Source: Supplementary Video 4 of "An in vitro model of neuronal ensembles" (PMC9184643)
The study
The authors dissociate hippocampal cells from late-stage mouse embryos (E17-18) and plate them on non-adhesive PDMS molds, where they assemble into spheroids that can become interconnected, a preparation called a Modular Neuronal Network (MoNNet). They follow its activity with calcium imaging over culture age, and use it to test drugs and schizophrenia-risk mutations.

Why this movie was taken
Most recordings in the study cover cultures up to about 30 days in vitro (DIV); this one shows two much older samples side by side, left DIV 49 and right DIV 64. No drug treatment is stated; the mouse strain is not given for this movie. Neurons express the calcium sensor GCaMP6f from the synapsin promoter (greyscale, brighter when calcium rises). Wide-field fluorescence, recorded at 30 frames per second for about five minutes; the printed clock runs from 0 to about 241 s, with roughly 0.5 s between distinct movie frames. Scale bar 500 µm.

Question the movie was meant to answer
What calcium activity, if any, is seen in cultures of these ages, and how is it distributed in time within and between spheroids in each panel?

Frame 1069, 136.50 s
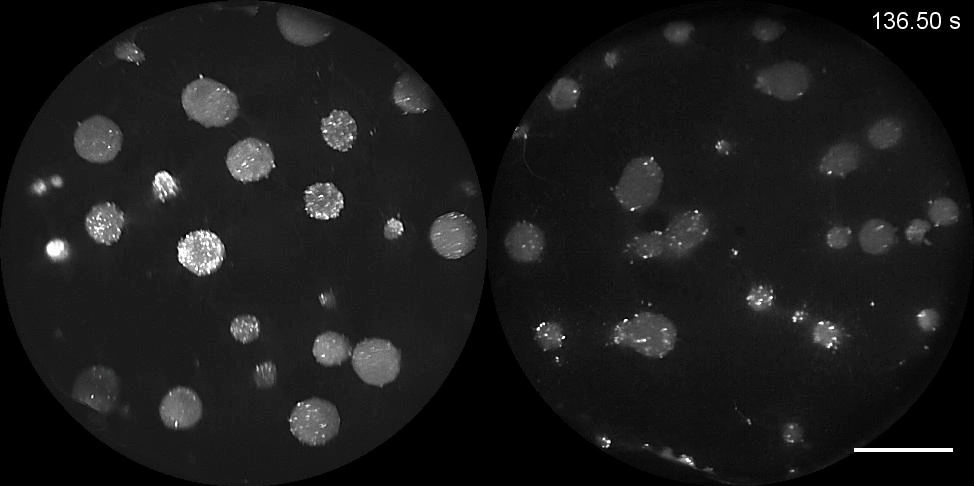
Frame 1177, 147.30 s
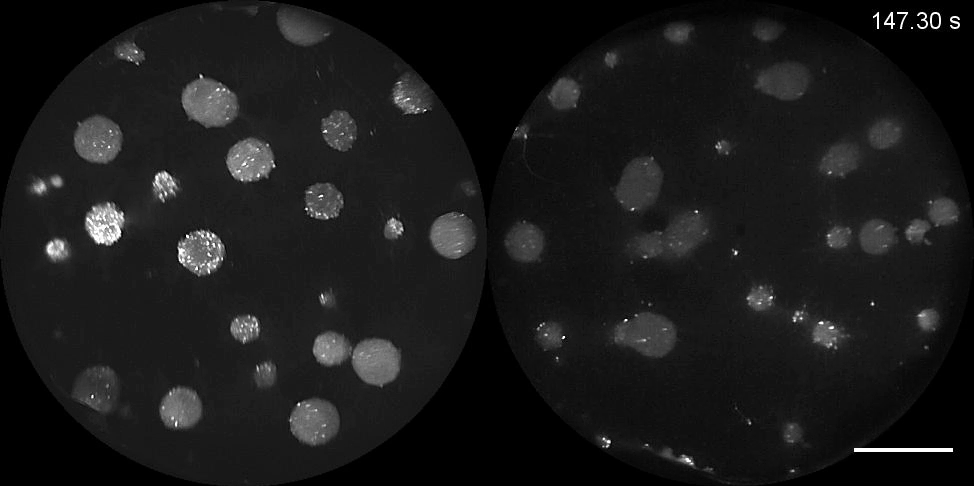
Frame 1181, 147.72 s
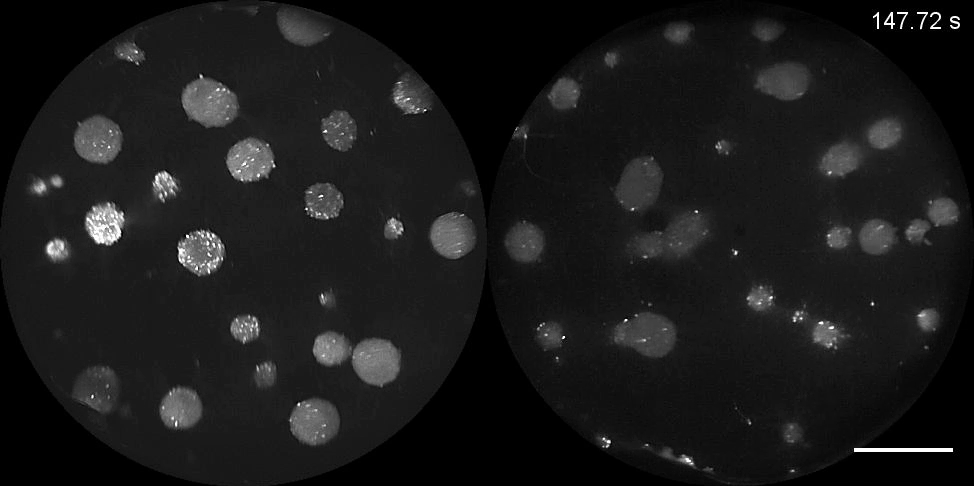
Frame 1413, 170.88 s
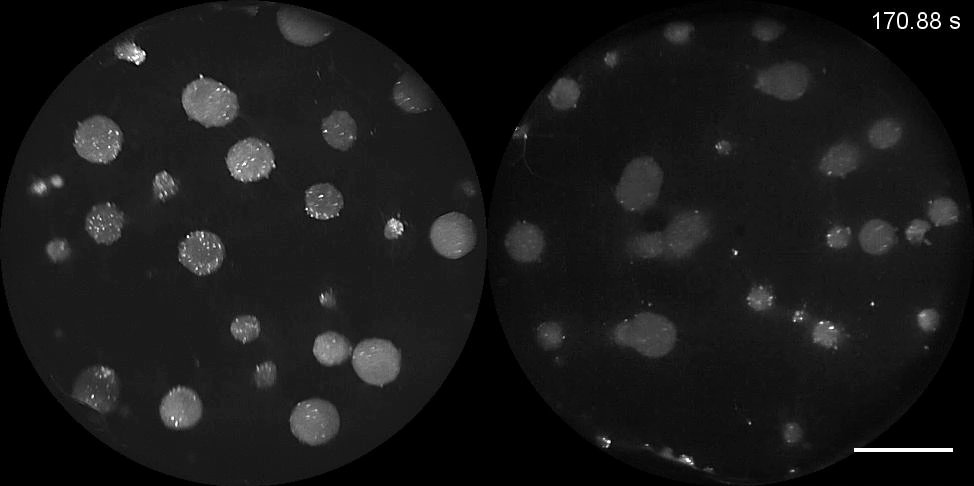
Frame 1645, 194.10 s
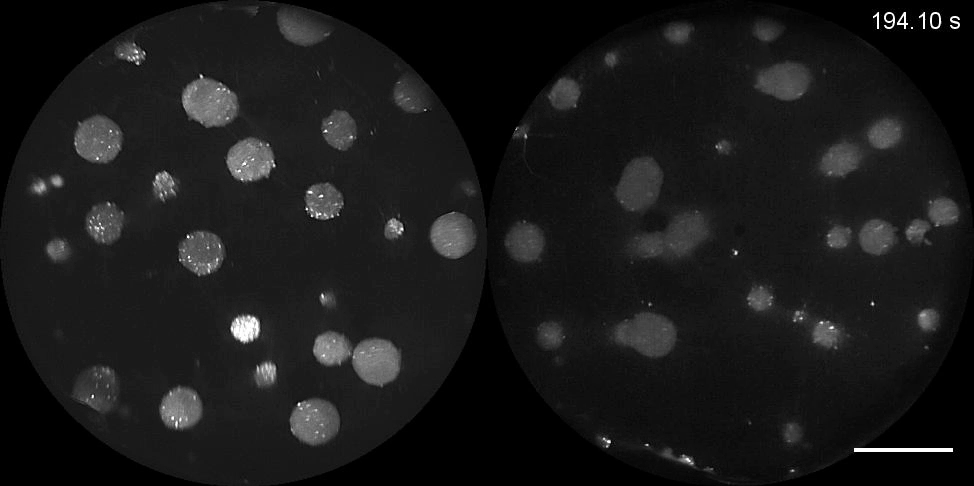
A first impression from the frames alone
After the train, its three main members stay nearly silent for over 100 s and stop following the other group. These spheroids shared weak events with the second group before 113 s. After the train they rise by less than about 5% at 147.7 s, and stay near rest even when the second group bursts fully near 212 and 233 s. Earlier bursts of the pear-shaped spheroid were followed by a new one within 12-20 s. Vesicle depletion normally recovers in seconds to tens of seconds, so a longer process is suggested: postictal-like depression, Na/K-pump hyperpolarisation, adenosine release, depolarisation block or injury. The silence is seen; all mechanisms are inference.

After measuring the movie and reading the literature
Neuron clusters respond weakly after a long burst
In one 64-day culture of connected neuron clusters, the three clusters that ran a 20-second burst train gave several-fold weaker responses to all ten measured small events in the following minute, while their neighbours' events kept their size; this happened after one train only, the cause is untested, and in other movies only about half of long bursts were followed by such a drop.

What could not be tested comes first: no stimulation, drug, later recording or second train is available, every fourth frame was decoded, and recovery of the response was not significant (p=0.15). What follows is a before-and-after comparison around one train in one culture.

These cultures are islands of hippocampal neurons that burst alone or in groups. In the DIV 64 panel an oval and a bilobed spheroid, joined by a pear-shaped one, run a train from 113 to about 134 s. The first reader said they then fall silent and stop following the other group.

The absence of full bursts is real but undiagnostic. The oval had no sustained burst for 113 s before the train, three second-group spheroids went about 167 s between full bursts, and some DIV 49 spheroids paused over 150 s. At 24 s, before the train, a full second-group burst left the pear unmoved, though one at 43.7 s was followed. This meets one of the reader's own refuting conditions.

The firmer result is in the small shared events. In 4 of 4 regions of the three spheroids, all 10 events after the train have a lower response ratio than all 9 before it (oval median 1.56 to 0.12, then 0.20), while the second group's event size is unchanged. Scatter, saturation and scaling do not explain it. The spheroids are not silent: the oval rises 3-7 grey levels at several events by 169-203 s. Resting brightness dips and partly climbs back, which argues against lasting calcium overload.

Several measurements narrow this. Some earlier events began in group 1, so it may have stopped leading rather than stopped following; only two earlier events clearly began in the other group, and for those the drop is nearer 2-5 fold. An event at 4.8 s, before the train, already reached the oval weakly. Some other spheroids also weakened, roughly in order of participation, but no dose test was run.

Elsewhere the effect is mixed. Small events fell more than two-fold after 36 of 78 long bursts and did not after 42. Selected Phase I spheroids in Video 2 clearly fell quiet for tens of seconds while low-participation neighbours continued, so quieting does not require old age.

The source text searched uses this video only to show that older cultures live and fire. Reduced responsiveness after a burst, recovering more slowly after longer bursts, is known in flat cultures (PMC3240185). What is left as new is its confinement to some modules, seen once. Post-burst depression is the likeliest reading at about 60%; a change of leader is the main rival; mechanism is untested.

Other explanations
1. Change of leader, group 1 no longer starting the events, rather than failure to follow (25%). FOR: at 78.1 and 96.1 s group 1 rose first or with others; the weak 4.8 s event. AGAINST: the two events led by 'top' at 104.1 and 108.5 s still raised the oval 9 and 7.
2. Chance fluctuation unrelated to the train (10%). FOR: full-burst gaps of 113-167 s are ordinary; n=1 train. AGAINST: no overlap in weak-event ratios.
3. Bleaching, focus or display scaling (<3%): oval and bilobed brightness falls 6-8% across the train and part may be bleaching, but a several-fold response loss with an intact second group is not.
4. Depolarisation block or calcium overload (<2%): predicts raised baseline; it is lowered.
5. Injury (<3%): small responses persist and look larger by 203 s; damage to a subset of cells is not excluded.

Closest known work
NEAREST, PMC3240185 (opened): cortical cultures on electrodes; response length and delay recover with inactivity since the last network burst, more slowly after longer bursts, attributed to synaptic depression and adaptation. Same: responsiveness reduced by burst history. What is left: the loss confined to some modules of a 3D culture while others keep their rhythm, seen with spontaneous events, for one train.
PMC3795681 (passages opened): series of network spikes separated by tens of seconds of silence; short-term depression plus 2-8 s adaptation. Differs: bicuculline, whole network.
PMC9616794 (passages opened): sodium-pump ultraslow afterhyperpolarisation up to about 60 s in tadpole spinal cord; cites about 30 s in rat hippocampal neurons. A candidate mechanism only.
PMC3770920 (passages opened): hippocampal superbursts, 10.5 s in controls and 36.5 s after hyaluronidase; passages read do not test responsiveness afterwards.
PMC5802926: passage search gave no match; abstract opening only. PMC4175468, PMC10534818: abstract openings only.

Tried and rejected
Scattered light: rejected, nearby background 0.4-2.3 against pre-train oval rises of about 21 at the same events. Scaling, saturation, repeated or spliced frames: rejected. Full-burst silence as evidence: rejected as undiagnostic. Recovery of the ratio: not significant. Direction of spread: not settled at 0.4 s. Generality after long bursts: not supported, 36 of 78. Dose dependence on participation: seen only as an ordering, not tested. One script failed and was rerun.

